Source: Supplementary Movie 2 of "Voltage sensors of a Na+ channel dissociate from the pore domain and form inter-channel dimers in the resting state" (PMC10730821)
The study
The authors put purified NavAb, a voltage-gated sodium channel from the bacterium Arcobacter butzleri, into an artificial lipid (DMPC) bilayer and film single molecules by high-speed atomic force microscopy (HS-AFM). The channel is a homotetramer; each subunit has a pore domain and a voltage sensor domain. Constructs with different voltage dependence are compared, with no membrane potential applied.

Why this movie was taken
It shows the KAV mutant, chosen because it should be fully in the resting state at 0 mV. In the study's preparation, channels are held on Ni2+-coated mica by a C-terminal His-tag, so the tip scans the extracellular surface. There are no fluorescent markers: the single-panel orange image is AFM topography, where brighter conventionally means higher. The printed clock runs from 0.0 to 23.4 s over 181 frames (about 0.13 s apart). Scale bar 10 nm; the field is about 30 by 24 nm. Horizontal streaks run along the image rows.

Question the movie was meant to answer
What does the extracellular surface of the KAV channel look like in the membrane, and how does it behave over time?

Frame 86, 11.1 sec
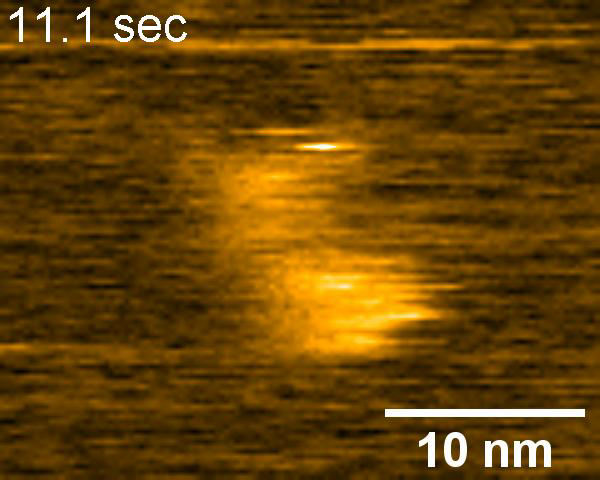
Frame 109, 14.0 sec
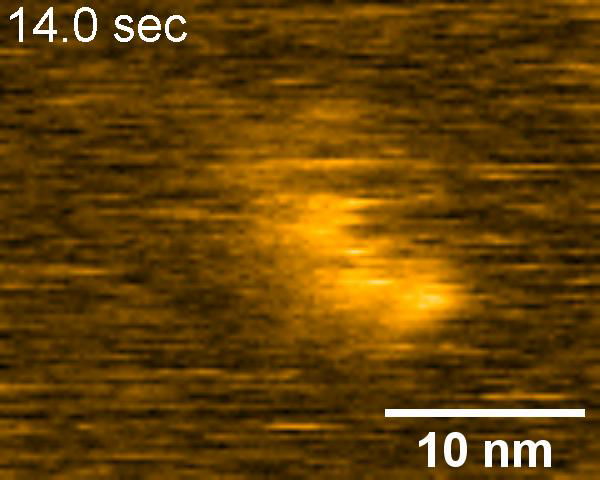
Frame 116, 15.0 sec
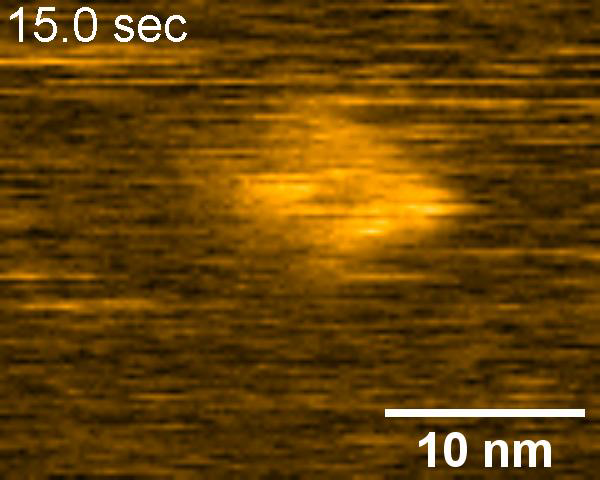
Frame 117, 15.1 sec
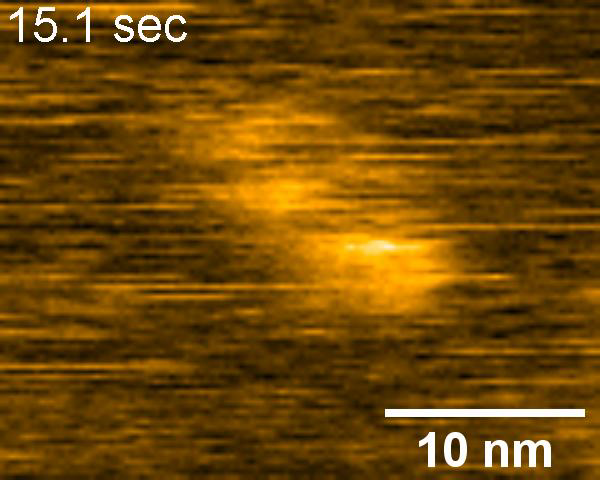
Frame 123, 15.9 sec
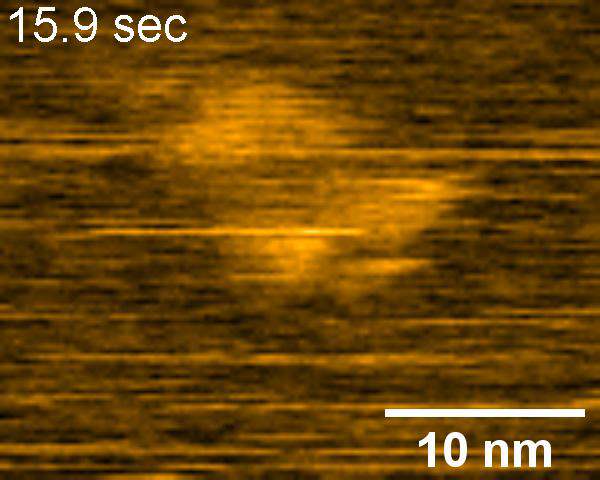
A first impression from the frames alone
The resting-condition channel repeatedly comes apart and regathers within a few scans, with no potential applied. Seen: after nearly 10 s as one compact body, the lobe and ridge lie about 7 nm apart (11.1 s), about 10 nm with a nearly lipid-level gap (13.0-13.4 s), together again (14.0-14.7 s), apart (15.1 s), joined (15.2-15.5 s), about 8 nm apart (15.6-16.1 s), joined (16.5-16.8 s) and about 11 nm apart (17.7 s). Total raised protein stays about the same to 17 s. Known: a closed NavAb tetramer is normally treated as a stable fourfold assembly with voltage sensors packed at its edge. Inference: domains of one channel reversibly separate in the membrane, either pore domains parting or voltage sensors leaving the pore. Motion during a line-by-line scan would have to repeat the same distortion over successive scans without carrying the ridge along.

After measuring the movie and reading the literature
An unstable channel mutant comes apart under AFM
In one AFM movie of one object, a mutant sodium channel stays a compact C-shaped lump for 85 scans, then splits into pieces about 6-12 nm apart that touch again and part several times before fading; the authors already use this movie to show that the mutant was too unstable to study.

The tests that would settle the cause are missing: no force series, no rotated scan, no height scale, no second resolved KAV molecule. What follows concerns one object in one movie.

NavAb is a sodium channel of four identical, non-covalently joined subunits. The first reader saw the resting-locked KAV mutant split into lumps and regather, and proposed that domains of one channel reversibly separate.

The splitting is in the pixels. A test that needs a comparable second peak and a clear dip fires in 0 of the first 85 frames and in 19 of the next 52, at about 6-12 nm. Across other smoothing and peak limits the second count runs from 11 to 22, and the first stays 0. Joined frames return at 14.0-15.0, 15.2-15.5 and 16.5-16.6 s. Six of the eight listed intervals hold; at 11.1 and 15.1 s the body is only stretched. The longest split run, seven scans, shrinks to three under stricter settings. Raised signal dips slightly from 15.9 s and roughly halves by the end.

Some measurements cut against a free break. All 19 splits lie along the same diagonal, which anchoring or a scan bias could cause, and later splits fall in streakier frames. Pure distortion still seems unlikely: the offset crosses scan lines, the main ridge stays in place in frames 98-104, and streak noise was then normal.

What parts is inferred. Averages of the compact frames show an open C of four lobes, with no closed ring; this fits a deformed tetramer. The smaller piece holds 16-50% of the signal, median 34%, so it could be one or two subunits, and in a few frames something as small as a voltage sensor. In E32Q/N49K, sensors detach while a pore ring remains. WT and N49K rings stay whole, but their crops could not show a 10 nm split.

The source paper largely answers the question. It says KAV could not be imaged because the tetramer was too unstable and hard to reconstitute, citing this movie, titled deforming tetrameric pore domains (a check and the movie list). Its other KAV sample stands too tall for proper insertion, and Methods say harsher scanning destroys samples. HS-AFM tips can break very strong bonds.

Only the re-contacts go unmentioned in the passages I read. Reversible subunit exchange in a membrane is reported for TRPV3 (second hand). The best reading is an unstable or poorly inserted KAV assembly coming apart under scanning, about 65%; physiological reversible opening is about 4%.

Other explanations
1. Voltage sensors leaving an intact pore (about 15%). For: reported in E32Q/N49K with distances up to about 10 nm in one channel (Fig. 3f,i), so distance does not exclude it; in frames 99 and 103 the small piece is only 16-21% of signal. Against: Movie 5 keeps a ring, while KAV shows an open C even when compact; distances of 10-12 nm exceed the authors' 7.6 nm helical-linker estimate.
2. Two or more KAV molecules or a small aggregate separating (about 10%). For: KAV clusters in Movie 1; stoichiometry unknown; the compact body covers 74-91 nm2, tip broadening included. Against: four lobes at tetramer-like spacing; the authors call it one tetramer.
3. Scan distortion, drift or streaks only (about 10%). For: same diagonal in 19 of 19 frames; later splits fall in streakier frames. Against: 0 of 85 earlier frames, offset across as well as along scan lines, split at normal streak noise in frames 98-104, main ridge staying in place.
Tip-induced break-up is inside the leading explanation: HS-AFM tips disrupt even streptavidin-biotin (PMC7496922).

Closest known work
Nearest opened: PMC10730821 (source, passages): same movie, instability and deformation stated. Left over: the time course and the re-contacts.
PMC11554575 (opened in passages): reports, second hand, HS-AFM of TRPV3 with transient, reversible protomer exchange between pentamers and tetramers by membrane diffusion (Lansky et al. 2023, primary not opened). Same kind: channel subunits leave and rejoin in a membrane. Differs: other channel and known subunit counts.
PMC10673230 (opened in passages): static AFM of hERG monomers, dimers and tetramers in a bilayer; no exchange seen.
PMC7496922 (opened in passages): HS-AFM tip disrupts streptavidin-biotin binding; same risk, different sample.
PMC6487023 (opened in passages): NaChBac concatemers unstable; biochemical degradation, not parting in a membrane.

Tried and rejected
First separation metric took any peak pair and flagged noise and border peaks (frame 114 at 12.5 nm though visibly joined); replaced. My earlier statement that both pieces are large was wrong as a general claim: the measured smaller share is 16-50%, so the voltage-sensor rival was raised. The seven-scan run shrinks to 3-6 with other settings. Streak noise did not rise before the first split; no repeated frames. WT, N49K and E32Q/N49K movies fail as full controls. Eight searches found no other AFM report of a voltage-gated sodium channel tetramer parting and rejoining (a check returned the source itself); openly licensed papers only.

